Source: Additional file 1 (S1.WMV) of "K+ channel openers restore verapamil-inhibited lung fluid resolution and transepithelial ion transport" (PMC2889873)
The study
The authors test how verapamil, a calcium channel blocker, and drugs that open K+ channels affect salt and fluid transport across lung epithelium, using mouse lungs, frog oocytes and H441 cells, a human bronchoalveolar epithelial line.

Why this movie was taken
It belongs to a pair of live recordings, one of control cells and one of cells incubated with verapamil for 10 min. The caption attached to this file describes an electrical recording and does not match the images. By file order this is probably the control movie, but that is not certain. A confluent field of H441 cells is loaded with the dye Fluo 4 AM (green, brighter when cytosolic calcium rises). Single panel, confocal microscope, 20x objective. The methods give one image every 4 s for 6 min 40 s, with 15 nM ionomycin, a calcium ionophore, added after 2 min of imaging. The frame count does not match this exactly. No clock or scale bar is visible.

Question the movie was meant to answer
How does the calcium signal in these cells behave over time before and after ionomycin is added?

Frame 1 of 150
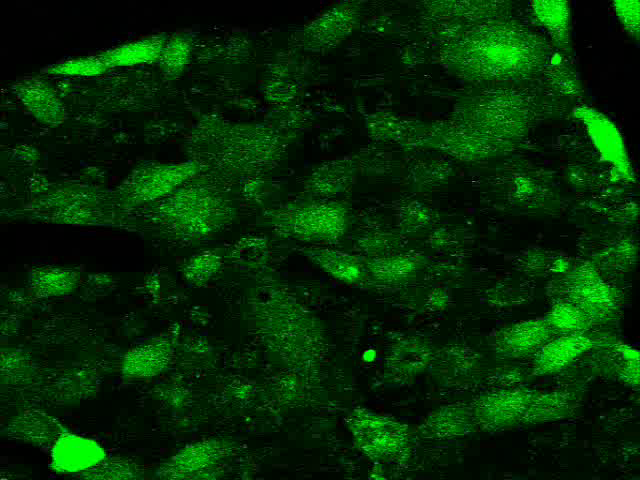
These H441 cells form an epithelial sheet, a model of the airway lining that absorbs sodium through apical ENaC channels and pumps it out basally with Na+/K+-ATPase, drawing fluid along. Calcium signals can tune this transport. In epithelial cells generally, pumps in the plasma membrane and endoplasmic reticulum hold resting cytosolic calcium near 100 nM, thousands of times below the level outside, so opening a channel or releasing a store raises it quickly. Esterases inside the cells trap Fluo-4, which reports those rises. Ionomycin will carry calcium across membranes; at 15 nM it probably empties internal stores first, with entry from outside following. The paired verapamil recording asks how a calcium channel blocker alters that response.

The sheet appears to be at rest, before ionomycin by the stated protocol: most cells hold a weak Fluo-4 signal, with moderately brighter cells scattered among them and no coordinated rise. A few cells stand out strongly, including an elongated one at the sheet's free edge and a rounded one beside a gap. They may have high calcium from stress or damage, but extra dye or greater thickness would look the same with this single-wavelength dye. One frame cannot separate these, so each cell's later change matters more than its starting brightness.

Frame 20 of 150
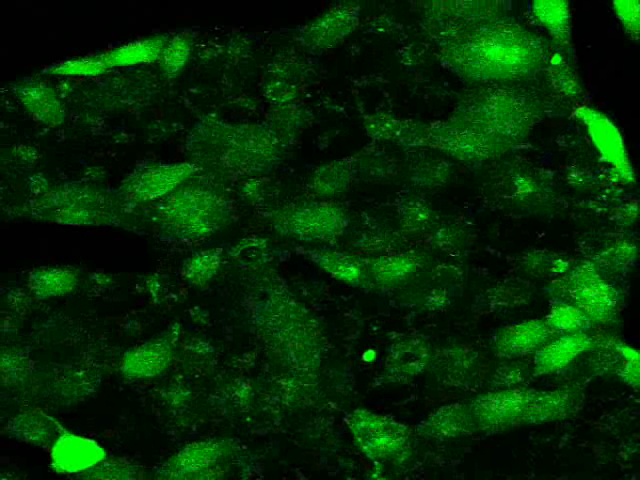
The sheet as a whole holds a steady calcium baseline: most cells stay dim or moderately bright and no wave passes between neighbours. A steady cytosolic level means that calcium leaking in from outside and from the endoplasmic reticulum is matched by removal, probably by the plasma membrane and ER pumps. The balance is not perfectly fixed in every cell: a few drift up or down on their own by roughly 10 to 20%, but no clear spike stands out. At about 50 s into the recording, ionomycin should not have been added yet, and the flat signal fits that.

The very bright edge cell and the rounded cell also stay bright. Keeping their dye argues against ruptured membranes, though not against stress, and they are saturated, so they would hide a further rise. Small bright spots persist inside several dimmer cells, perhaps dye trapped in organelles rather than local calcium release, which would normally flicker. The moderately lit cells are therefore the better reference for the ionomycin response.

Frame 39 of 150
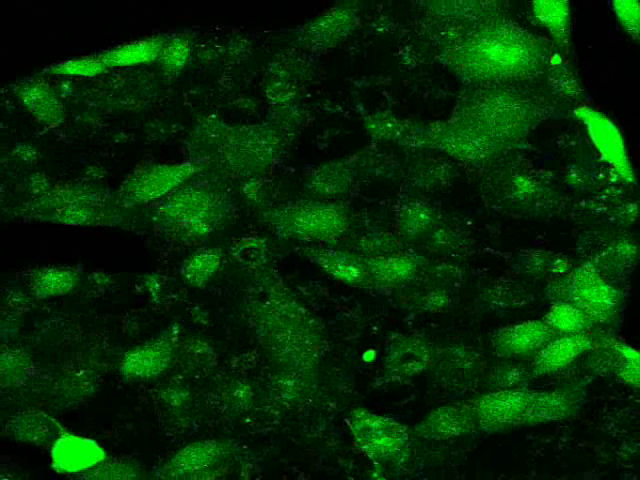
The sheet as a whole keeps its resting calcium balance, but one cell fires a calcium transient on its own. This dim cell, just above the moderately bright pair near the centre, begins to rise faintly by frames 26 to 27, jumps at 29, peaks at about twice its resting Fluo-4 signal at 30, and is back to baseline by 36, roughly 25 s in all. A short release from ER stores through IP3 receptors, then removal by pumps, could produce this, though brief entry from outside would look similar. It refines my last note: clear spontaneous spikes do occur.

The pair touching it below does not follow. A cell close by, above and beyond the pair, starts a slower rise as the spike ends, up about 40% by frame 39. It may be independent, or the first cell may have passed on a weak signal such as ATP or IP3; two cells cannot decide this.

The 150 frames hold 100 distinct images, which at 4 s each fill the stated 6 min 40 s, so each frame stands for about 2.7 s. The spike therefore begins about 70 s in, well before the stated addition at 2 min (near frame 46), so ionomycin is not its cause.

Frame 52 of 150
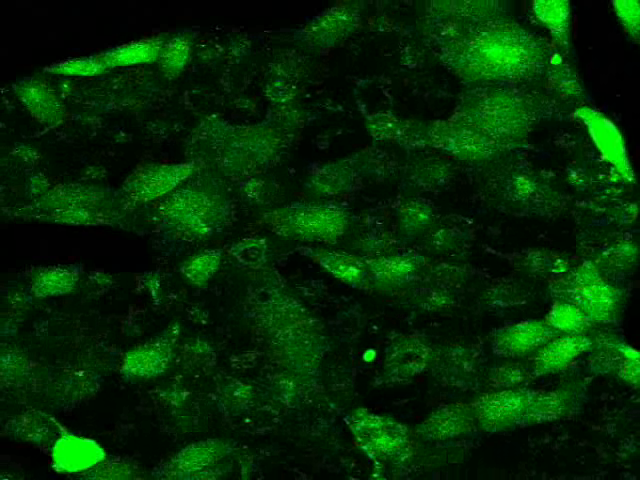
The sheet's average calcium still sits at its resting level, but several single cells fluctuate on their own. The cell above the pair that had begun to rise peaks near 1.5 times its resting Fluo-4 signal at frames 42 to 45 and is falling by 52. The moderately bright cell left of it brightens mainly in its right half, also by about half at frame 45, and then recedes. A very dim cell near the lower border more than doubles around frame 47. These rises are slower and smaller than the earlier spike and do not merge into a wave; the first cell does not fire again. Occasional store release or brief entry in individual cells, answered by pumps, would explain them, and three of the four cells lie close together, so weak local signalling is possible.

The rises start at or before frame 42, ahead of the stated ionomycin addition near frame 46, so the drug probably does not cause them. By frame 52 the ionophore would have had about 15 s to mix and enter membranes. That delay is unsurprising, so the absence of a sheet-wide response cannot be read as resistance to it.

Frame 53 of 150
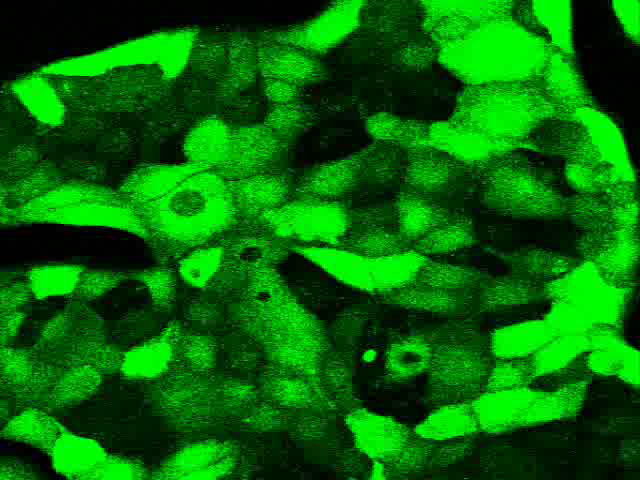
Ionomycin has most likely now reached the cells: calcium rises across nearly the whole H441 sheet between two consecutive images, unlike the earlier single-cell events. Such synchrony fits an ionophore added to the bath better than a wave passed between neighbours. The drug probably releases ER calcium and lets more in from outside, faster than pumps can remove it. The jump comes about 2 min 16 s to 2 min 20 s into the recording, 16 to 20 s after the stated addition, a reasonable delay for mixing and membrane entry.

Many moderately bright cells now saturate Fluo-4, hiding their peaks, while many dim cells gain clear outlines and a few patches stay dark. Dye loading, calcium handling or cell height could explain that unevenness. One strongly responding cell has a darker oval, probably its nucleus: the oval keeps about the signal it had at rest while the cytoplasm around it rises severalfold.

Cell-free gaps remain black, arguing against a simple brightness offset. The cells do not shift sideways, and small dark hollows now obvious were already faintly present at rest, so bright cytoplasm may simply outline them. A small focus change or a recording pause during drug addition remains possible, so the true speed and size of the rise are uncertain.

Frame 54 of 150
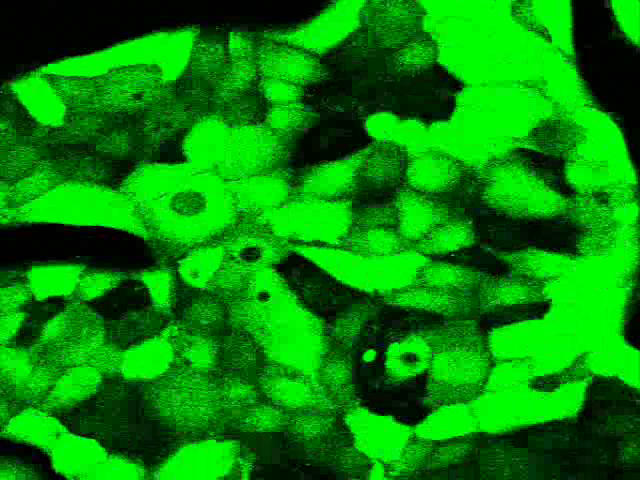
Calcium is still climbing across the H441 sheet, so ionomycin's effect builds over at least two images, with release and entry still outrunning the pumps. Cells in the middle of the sheet that were only moderately lit at frame 53 now approach saturation, and many dim cells brighten too; about a third of the rise so far arrives in this second step. Cell outlines and internal hollows hold their places between these two frames, so a focus shift cannot easily explain it, which strengthens the case for a real calcium rise.

Groups near the sheet's edge saturate and merge, so their peaks cannot be compared. No wavefront is visible. A few patches within the sheet stay very dim, but they are brighter than cell-free gaps and the largest one brightens weakly too, so they are probably poorly loaded cells rather than spaces.

The dark oval stays dim as its cytoplasm saturates. At rest this region was at least as bright as the surrounding cytoplasm, so it holds dye, and a nucleus fits better than a vacuole. Calcium usually enters nuclei readily, as shown in neurons (PMC1950097), so why this one barely rises is unclear. The small round hollows were dark at rest as well and are better candidates for vacuoles.

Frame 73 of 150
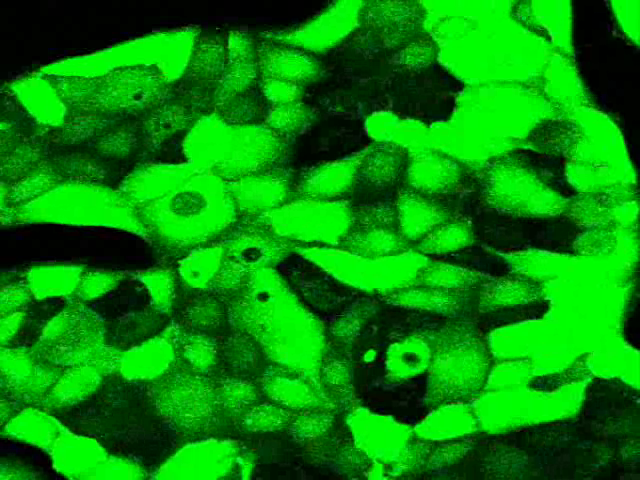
The H441 sheet has moved from a fast calcium rise to a sustained plateau. Most cells that brightened at frames 53 and 54 are still bright at 73, about 50 s later, and the sheet's average signal is within about 2% of its peak, with no synchronous oscillation. ER stores hold a limited amount of calcium, so release alone would usually fade as pumps export it. Continued entry, through ionomycin itself and perhaps store-operated channels, probably now balances removal, though slow clearance could also prolong the signal.

The strongest responders may be starting to recover: within the saturated group near the sheet's free edge, borders and an oval outline emerge by frames 70 to 73, suggesting parts have slipped just below saturation. Pumps or mitochondrial uptake could cause this. Bleaching is less likely, since the resting sheet did not fade over the first 2 min. Sharper borders elsewhere may partly reflect video compression settling, so they do not prove a fall.

The sheet keeps its shape, with no visible rounding or detachment. Its darkest patches stay dim, the largest holding its weak rise without change.

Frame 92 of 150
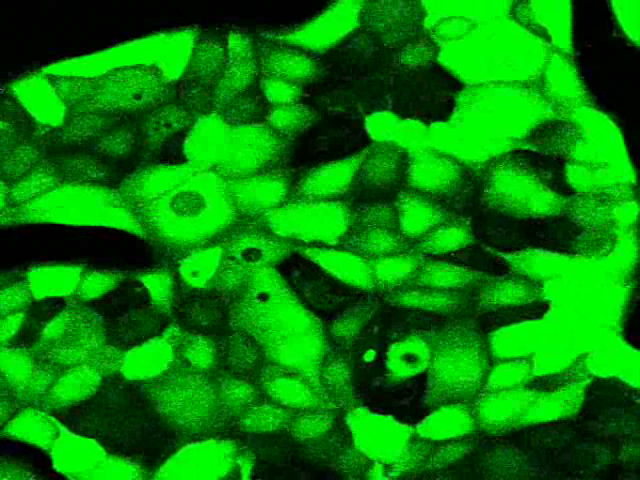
The H441 cells are now losing some of their calcium signal, slowly and gradually, while the sheet as a whole stays well above its resting level. Just below the centre, what looked like one long saturated cell shows a dividing border by frame 83 and two separate cells by 92; a saturated strip of cells bordering the dim region at the lower corner begins to resolve in the same way. The first two are the moderately bright pair seen at rest, merged by saturation and not cells dividing, and their emergence strengthens the earlier hint of recovery. About half of the lit, unsaturated sheet dims at least slightly.

Removal by plasma-membrane and ER pumps probably now slightly exceeds entry, perhaps as store release runs down, with residual influx sustaining the rest. Dye loss could also produce a slow fall; bleaching is a weaker explanation, because resting cells did not fade under the same imaging. The edge band remains saturated, so a decline there would be hidden, and its persistence cannot show that those cells clear calcium more slowly. No synchronous oscillation or detachment appears.

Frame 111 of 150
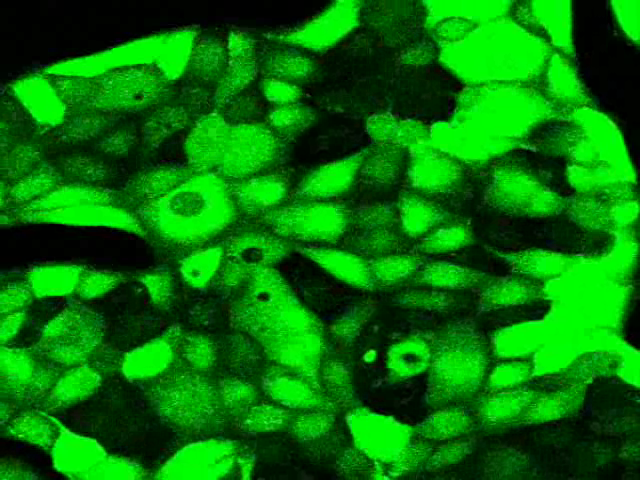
Calcium recovery in the H441 sheet continues and speeds up, but cells now differ clearly in how fast they lose the signal. Two small rounded cells beside the large dark patch hold near saturation until about frame 101, then fall to a moderate level by 111. A cell at the sheet's edge, next to the dim region at the lower corner, falls from saturation to about half between frames 92 and 111, exposing a dark spot inside it, while the adjoining edge band stays saturated. Left of centre, another merged bright area resolves into two dimmer cells.

Uniform bleaching would not make selected cells drop this much while most moderately lit neighbours dim only slightly, so it is very unlikely as the main cause. Individual cells probably differ in pump activity, remaining store release or calcium entry, although dye leakage from particular cells could look the same. Because saturation hides the start of each fall, apparent delays between cells are not reliable.

Much of the sheet remains above its earlier baseline, so recovery is incomplete, probably because some calcium entry persists.

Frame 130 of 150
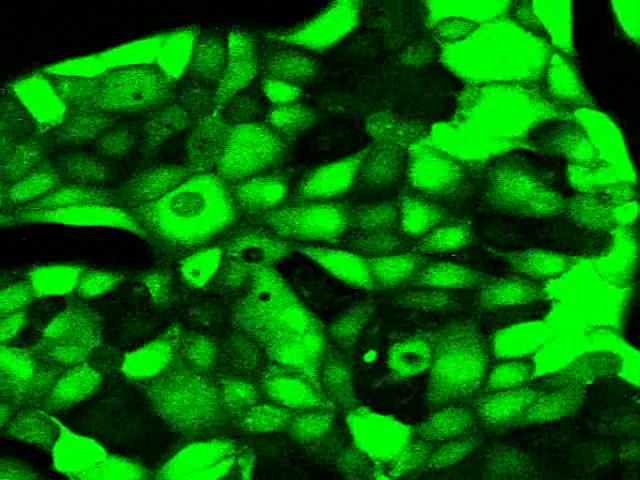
Calcium is being restored cell by cell. The clearest case is one of two rounded, touching cells just above the cell with the dark oval. Both were similarly bright near frame 98. The left cell was already falling by 111 and then drops steeply, from about 70% to 40% of its earlier maximum signal between frames 114 and 127, about 35 s, while the right one hardly changes. This is much faster than the slow drift of the sheet. Removal has probably overtaken entry in this cell, as its stores ran down or its pumps were activated by the calcium load. Two touching cells in the same bath diverging this far also suggests that any gap-junction coupling between them is too weak to equalise calcium. Dye leakage remains possible; at frame 130 the cell is still dimming and remains above its own resting signal.

The two small cells beside the dark patch keep dimming, as does a flattened cell above the gap. About two thirds of the lit, unsaturated sheet also dims, mostly slightly, and the edge band stays saturated, so ionomycin's effect largely persists.

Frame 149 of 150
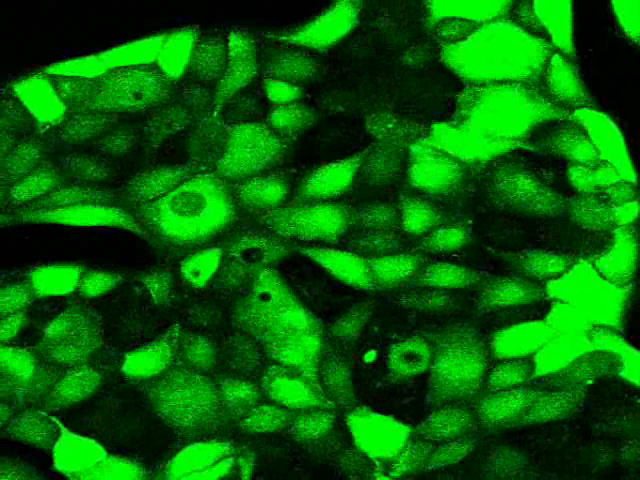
Calcium recovery is now slow and widespread, and near the end of the recording most H441 cells are still only partly recovered: the sheet's average signal keeps a little over half of its rise. No cell falls as abruptly as the one near the dark-oval cell did earlier. That cell drifts down close to its own resting level without a second spike, while its brighter partner fades slightly. In the edge band, described earlier as persistently saturated, borders between cells now emerge along the free edge, so some signal has begun to fall there, although most of these cell bodies remain saturated.

Pumps probably exceed calcium entry by only a small margin, with ionomycin still in the membranes sustaining some influx a little over 4 min after the rise. Bleaching probably adds little, since resting cells did not fade, and it cannot explain the earlier selective drops.

Across the movie, a steady average baseline with a few independent single-cell rises gives way to a sheet-wide rise, a plateau and uneven, incomplete recovery. The cells stay attached. Saturation hides true peak heights, so any verapamil comparison should rest on cells that never saturate.

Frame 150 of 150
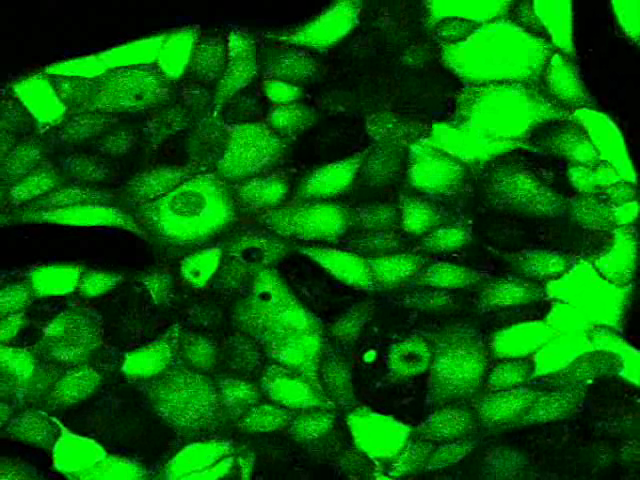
The H441 sheet does not visibly change in this last step: cells near the centre keep nearly the same Fluo-4 levels, and the small dark, probably vacuolar hollows stay in place. Calcium entry and removal are therefore close to balance over these few seconds, which fits the slow drift of the late recovery. The recording stops with many cells still well lit, so it cannot show whether they would return to baseline while ionomycin is present.

One alternative remains for the sheet-wide rise. Mechanical stress can make epithelial cells release ATP, which raises calcium in neighbours; in scraped A549 lung monolayers this travels from the wound as a wave over tens of seconds (PMC2857883). Here the sheet rises almost together without a wavefront and then holds a long plateau, which favours ionomycin. In the paired recording the signal starts to rise at about the same time but climbs gradually, so fluid addition did not produce an abrupt jump there, although those cells were treated differently. A mechanical contribution to the first jump is still possible. A vehicle addition would separate the two, and the comparison needs equal dye loading.

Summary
H441 cells keep cytosolic calcium low by balancing leaks from outside and from the ER against pumps. Ionomycin carries calcium across membranes and upsets that balance. The 150 frames hold 100 distinct images, which at 4 s each fill the stated 6 min 40 s. From frames 1 to 52 the sheet's average Fluo-4 baseline was steady, with a clear single-cell spike (about frames 27 to 36, roughly 25 s) and a few slower, smaller rises in other cells (frames 33 to 52). At frame 53, about 2 min 16 s to 2 min 20 s and 16 to 20 s after the stated addition, calcium rose almost sheet-wide and climbed further at frame 54. Store release and entry from outside probably both contributed. The signal peaked near frame 57 and was within about 2% of that at frame 73, probably because entry continued. It then declined unevenly, fastest between frames 92 and 130. Some cells dropped sharply, probably as removal overtook entry, while most dimmed slightly. At frame 150, a little over 4 min after the rise, the sheet kept a little over half of its average rise. The sheet stayed attached.

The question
The movie answers this largely. Before the rise, average calcium is low and steady (frames 1 to 52), with a few independent single-cell rises. It then jumps in most cells (frames 53 and 54), stays high (frame 73), and recovers slowly and incompletely (to frame 150), without synchronous oscillation. The order and timing are clear, and the rise fits the stated ionomycin addition. The cause is less certain: no frame marks the addition, and a small focus change, recording pause or mechanical response to added fluid could contribute to the first jump. Saturation hides peaks and early decay. Dye loss may add to the fall; bleaching probably adds little, since resting cells did not fade. In the paired recording the signal begins to rise at about the same time but climbs gradually over about 2 min, to only about 1.6 times its resting average, against about 3.2 times here. That would fit this being the control if verapamil blunts the response, but the caption attached to the paired file calls that one the control, so the identity stays unresolved. The movies alone cannot prove verapamil's effect.

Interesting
Touching cells recover independently. Of two cells similarly bright near frame 98, one falls steeply between frames 111 and 127 and ends near its resting level, while the other stays bright. Pump activity, remaining stores or calcium entry may differ, with coupling too weak to equalise calcium. The divergence is clear; the cause is uncertain because dye could leak. A ratiometric dye, dye-transfer tests and pump inhibitors would help.

Many free-edge cells stay saturated longest. Edge cells may carry more calcium entry or be stressed, but several were already bright at frame 1, so dye loading or cell height is equally likely. Confidence is low. Ratiometric imaging at lower gain, with height measured by z-stacks, would test this.

One bright cell contains a large oval that hardly changes when the cytoplasm around it saturates at frames 53 and 54, and still looks dark at 150. At rest this region was at least as bright as the cytoplasm, so it holds dye. It is more likely the nucleus than a vacuole, but why its signal barely rises is unclear; a small focus change could contribute. A live DNA stain, z-stacks and a nuclear calcium sensor would decide.

